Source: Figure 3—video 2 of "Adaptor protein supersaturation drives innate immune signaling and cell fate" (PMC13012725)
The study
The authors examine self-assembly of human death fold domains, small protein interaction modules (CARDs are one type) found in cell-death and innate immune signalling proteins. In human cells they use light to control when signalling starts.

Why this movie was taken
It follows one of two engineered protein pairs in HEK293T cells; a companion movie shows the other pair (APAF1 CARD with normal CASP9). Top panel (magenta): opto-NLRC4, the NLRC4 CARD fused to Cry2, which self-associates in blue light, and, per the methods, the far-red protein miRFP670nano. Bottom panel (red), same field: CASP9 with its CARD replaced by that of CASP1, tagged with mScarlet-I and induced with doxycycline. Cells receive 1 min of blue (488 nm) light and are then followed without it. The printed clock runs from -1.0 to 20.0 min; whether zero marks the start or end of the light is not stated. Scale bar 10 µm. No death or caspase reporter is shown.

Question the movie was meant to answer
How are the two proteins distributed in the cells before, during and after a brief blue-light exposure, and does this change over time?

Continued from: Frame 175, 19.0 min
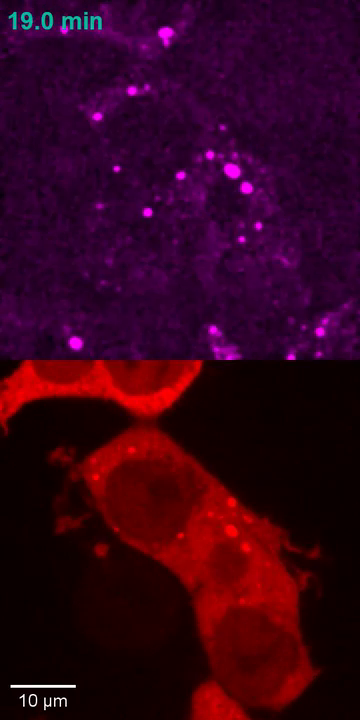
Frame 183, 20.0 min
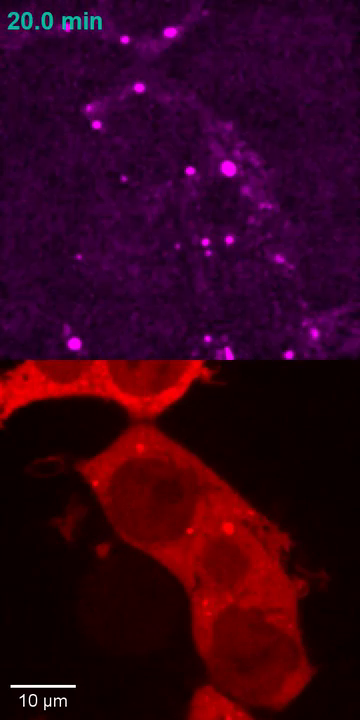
CASP9 ends the movie still held in opto-NLRC4 assemblies, nineteen to twenty minutes after the light. The dominant assembly above the middle nucleus barely moves and becomes rounder, with its CASP9 focus attached. Matched pairs also remain at the central cell's upper tip and margin and between the central and middle nuclei, and one is now clear above the lower nucleus.

The second cluster beside the dominant one fades in both proteins together. The dominant body has not clearly grown, so movement out of focus or dispersal is likelier than merging. The CASP9-rich focus near the gap also disappears from its place, leaving its identity unresolved.

Opto-NLRC4 puncta still hold about three quarters of their 1.0 min signal, whereas opto-APAF1 clusters in the companion movie are back to background. The same Cry2 switch has therefore had time to relax, so the NLRC4 CARD probably holds these assemblies together. The bright cluster beyond the low-CASP9 neighbour also persists, where CASP9 is undetectable, so NLRC4 CARDs seem not to need CASP9 for this.

Most CASP9 stays soluble. The cells still ruffle without rounding or sustained blebbing, but without a caspase reporter, activation remains untested.

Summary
Blue light makes Cry2 self-associate, clustering the NLRC4 CARDs it carries. These clusters should capture the CASP1 CARD grafted onto CASP9. At -1.0 min, CASP9 is soluble and cytoplasm-rich, and opto-NLRC4 is mostly diffuse with a few puncta. The signal held in opto-NLRC4 puncta more than doubles between 0.0 and 1.0 min, the same minute in which opto-APAF1 clusters grow in the companion movie, so zero probably marks light onset. CASP9 remains almost entirely smooth then, with a few faint partners.

From 7.0-8.0 min, compact CASP9 foci repeatedly match opto-NLRC4 clusters. The dominant pair at 10.0-12.0 min then moves together by 14.0 min, suggesting physical attachment. A few assemblies become much larger while many small puncta remain, and several still carry CASP9 at 20.0 min. Opto-NLRC4 puncta keep about three quarters of their 1.0 min signal at 20.0 min, whereas opto-APAF1 clusters are down to about 11% at 10.0 min and to background by the end. CARD contacts, rather than Cry2, therefore probably hold opto-NLRC4 together. Most CASP9 stays soluble, its cytoplasmic level steady within about 5%, with no spreading polymerisation. The cells keep ruffling and show no overt death, but caspase activity is untested.

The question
Before light, both proteins are mainly diffuse (-1.0 min). During the exposure, opto-NLRC4 gains puncta, while CASP9 stays mostly diffuse (0.0-1.0 min). Afterwards, opto-NLRC4 puncta persist, a few grow, and a small share of CASP9 joins some of them (8.0 and 12.0 min). The widest matching is at 19.0 min and is still clear at 20.0 min, at the central cell's upper tip and margin and around the middle nucleus.

The movie answers well how the distribution changes: clusters outlast the light. Direct binding and caspase activation are not shown. Some overlap of the two proteins precedes the light: CASP9 at opto-NLRC4 puncta is about twice that of random cytoplasm at -1.0 min (only six puncta), about 1.5 times at 4.0-5.0 min and 2-2.7 times at 16.0-20.0 min. Focus changes, one small field and no unlit control also limit it. The companion differs in its CARD, CASP9 and expression level.

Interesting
1. A bright opto-NLRC4 cluster just beyond the low-CASP9 neighbour persists to 20.0 min, in what is probably another cell, where CASP9 is about 2% of the central cell's level or less. NLRC4 CARDs seem to sustain assembly without CASP9; this also argues against bleed-through explaining the matches. Persistence is fairly certain, the mechanism less so. Compare Cry2 alone and CARD-interface mutants in CASP9-free cells.

2. The largest opto-NLRC4 bodies grow from about 2-3 µm² (1.0-4.0 min) to about 5-6 µm² (15.0-20.0 min, blur included), while about 30-45 small puncta remain. This suggests sticking, merging or continued growth in the dark. I am moderately confident, since focus changes both count and size. Fast volumetric imaging would track fusion; FRAP would show whether assemblies are fluid or solid.

3. CASP9 capture stays local despite abundant soluble protein. In the companion, normal CASP9 gathers so widely that the soluble pool falls by nearly half, then returns as clusters dissolve; here few clusters form but they last. The CASP1 CARD may be limited by available NLRC4 template, or lie below the concentration needed to spread. In other work, BCL10 kept polymerising after its Cry2-driven CARD9 seeds had dissolved [PMC9342958]; no such spread is seen here. Vary doxycycline dose, measure CASP9 inside and outside clusters, and add a caspase reporter with longer imaging to test whether this small captured share activates CASP9.

